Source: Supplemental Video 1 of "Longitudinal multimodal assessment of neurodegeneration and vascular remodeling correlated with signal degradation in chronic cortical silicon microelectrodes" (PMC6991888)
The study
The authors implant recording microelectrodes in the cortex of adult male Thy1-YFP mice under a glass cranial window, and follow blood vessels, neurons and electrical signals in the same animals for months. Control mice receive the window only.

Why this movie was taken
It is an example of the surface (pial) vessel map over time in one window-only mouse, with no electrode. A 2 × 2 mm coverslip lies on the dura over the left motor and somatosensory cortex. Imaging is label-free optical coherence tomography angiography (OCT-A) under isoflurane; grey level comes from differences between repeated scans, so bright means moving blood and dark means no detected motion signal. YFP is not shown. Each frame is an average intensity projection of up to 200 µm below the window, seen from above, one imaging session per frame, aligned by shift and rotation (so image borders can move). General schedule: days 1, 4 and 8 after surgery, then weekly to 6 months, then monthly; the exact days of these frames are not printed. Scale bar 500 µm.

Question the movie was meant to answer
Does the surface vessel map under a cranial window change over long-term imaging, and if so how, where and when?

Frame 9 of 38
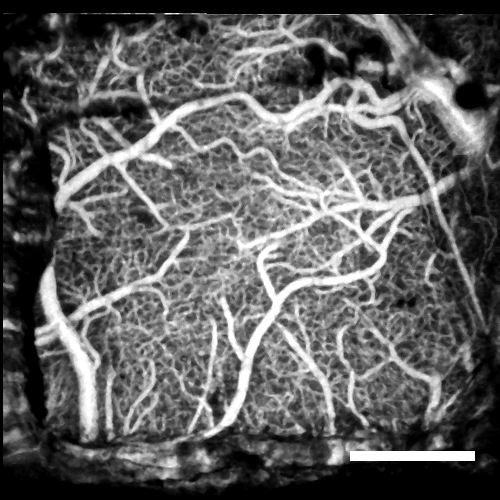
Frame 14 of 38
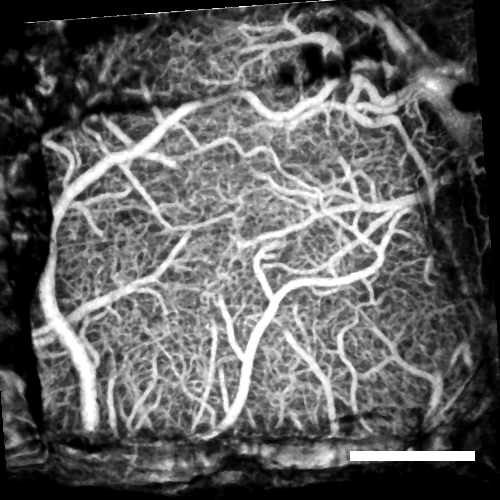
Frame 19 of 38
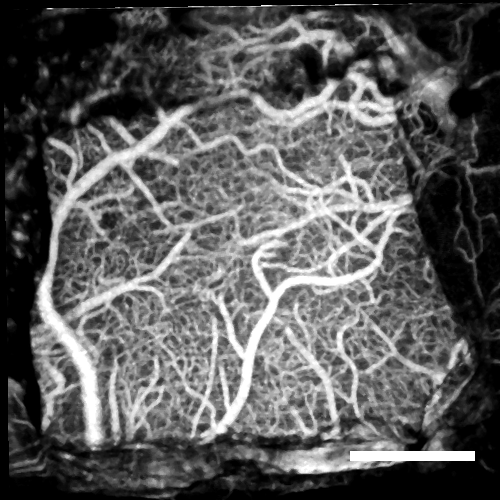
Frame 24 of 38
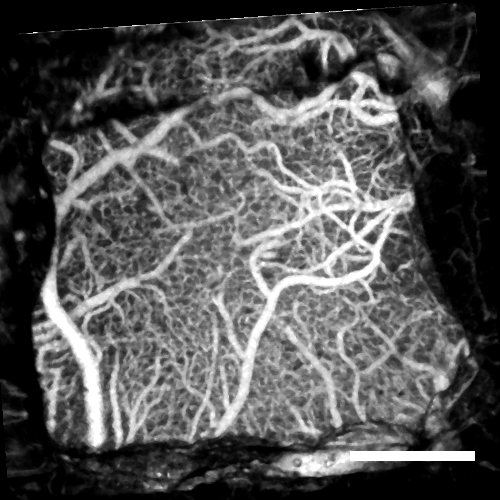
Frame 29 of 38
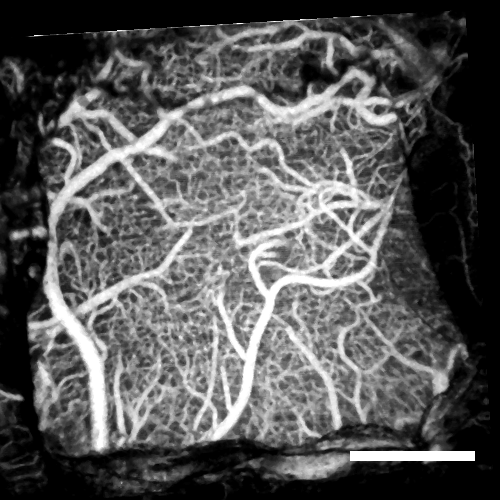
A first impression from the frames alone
A thin cross-link becomes a broad arcade as the nearby trunk's end is lost from view. Seen: around frames 5-9 a slender curved vessel crosses the parallel branches of the fan. From about frames 21-24 this region holds a thicker arch, and by frame 33 a wide rounded loop is among the most prominent local vessels. The wedge had cut the trunk at its border by about frames 16-19. Established: flow and shear can enlarge pial collaterals outward over weeks. Inference: this may be collateral enlargement driven by compression or loss of flow in the hidden trunk. Partial shadowing, a depth shift, or merging of neighbouring vessels could imitate it.

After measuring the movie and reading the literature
A new surface vessel slides, widens, forms loop
In one mouse watched under a glass skull window for months, a thin vessel first seen after surgery crept sideways over nearly still neighbours, widened, and ended as a prominent loop around the time the nearby vessels' inner connection went out of view.

This is one arcade in one mouse, in the only surface movie. Its depth, flow direction and junctions could not be tested.

The first reader saw that a broad rounded arcade comes to dominate the medial fan of surface vessels. That is right. Its stated origin is not. The slender cross-link of frames 5-9 is a separate vessel: already broad in frames 1-2, side by side with the arcade, and lost under the wedge after frame 33. The arcade grows from other strands. Its upper right part is not seen in frames 1-2 and is a thin bow by frames 4-5, the phase of post-surgical vessel growth.

The widening survives controls. The left limb goes from 4.5 px in frames 5-15 to 8.3 px in frames 31-33, about 18 to 33 um, and contrast doubles; none of six matching corridors rose comparably. Some width may come from two strands merging near frames 27-29.

The most unusual feature was not in the original note: the arcade travels. Its left strand shifts 5-6 um per session up to frame 24 on three of three oblique lines, against less than 1 um for five of five controls. The right limb moves the same way at 3-4 um. Across the field, 6 of 920 tracks exceed 3 um per session and one exceeds 5; that one is the arcade. Against this, the grid caught the arcade on one line only, nearby branches drift 1-2 um, and one patchy capillary control drifts 2.7 um. The loop is thus loosely tied to the pial bed, or lies in another layer such as dura.

Is it a collateral answering lost flow? Partly supported. The medial arm falls from contrast 101 in frame 30 to 30 in frame 31, while the limb rises from 97 to 132 by frame 33. The frame 33 map looks like a detour, and the bottom trunk keeps its width. Yet most of the widening came earlier, and the arm may only be shadowed. Cause remains inference.

The paper calls new growth minimal in this movie, attributes late loss to regrowth blocking light, and notes 'disorganized' pial vessels in another mouse. Figures 1 and 8 do not show the surface map. It does not follow this vessel in the parts read. Searches found pial and collateral remodelling elsewhere, but no loop moving over the pia. The original depth volumes and Doppler would decide between a pial bypass and an overlying dural loop.

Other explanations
1. Dural or regrowth-layer vessel overlying the pia (about 35%; could share the same movement and growth). For: it moves over nearly still features away from the advancing wedge, and distinct vessels later lie on the wedge. Against: its ends appear to join pial branches; a projection cannot decide. No depth test was possible.
2. Enlargement of the old cross-link, as the reader proposed (under 5%). Against: that link coexists with the arch and is lost.
3. Focus, isoflurane or display scaling (under 5%). Against: 0 of 6 corridors and no distant vessel share the steady rise.
4. Merging of neighbouring strands in projection (about 25% that it explains much of the width). For: two parallel strands approach and join near f27-29. Against: width and contrast stay high when one strand is resolved, f31-35.
5. Whole-tissue shift or registration drift (under 5%). Against: 1 of 920 tracks exceeds 5 um/session and it is the arch strand. For a small part: nearby pial branches drift 0.7-1.7 and one capillary about 2.7 um/session in the same direction.
6. The medial arm is merely shadowed, its flow unchanged (about 50% for the arm). The paper attributes the dark area to blocked light; loss of flow is not shown.

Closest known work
Nearest opened: PMC6991888 (source): same mouse and movie; reports general superficial growth, late disorganisation and regrowth. Left as new: this single vessel's course, its motion and its timing against the covered medial arm.
PMC4332216 (opened, passages): repeated two-photon imaging of neonatal mouse pial networks shows pruning and a weak link of shear with later diameter change; same idea of pial remodelling, but neonatal, over days, and no moving arcade.
PMC11526934 (opened, passages): collateral changes after MCA stroke in diabetic mice; shares collateral compensation, differs in cause and time scale; no sideways-moving vessel in the passages read.
PMC7339873 (opened, keyword search, no match): chronic OCT through a ceramic implant.
PMC11315756 (not opened, abstract opening only): collateral venous routes in patients with tumours blocking the superior sagittal sinus; same rerouting idea, human and chronic.
PMC6655539 (not opened, abstract opening only): collaterals in retinal vein occlusion by OCT-A.
Looping growth, in which tissue tension moves whole vessels, is recalled and untested; no searches were left.

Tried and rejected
Rigid local phase correlation mis-locked in f1-2 and over-shifted f3-10. Dense optical flow distorted small vessels beside the arch and was replaced by heavily smoothed displacements; motion was measured on raw frames. The upper-limb route switched vessels before about f16, so its widths are not evidence. Strand tracking jumped after f24, so speeds are fitted only up to f24. The wedge-front threshold was too noisy for a speed correlation. The whole-field motion grid is a weak detector: it caught the arch on one line. The deep movie shows capillaries up to the dark border but cannot give the arch's layer.

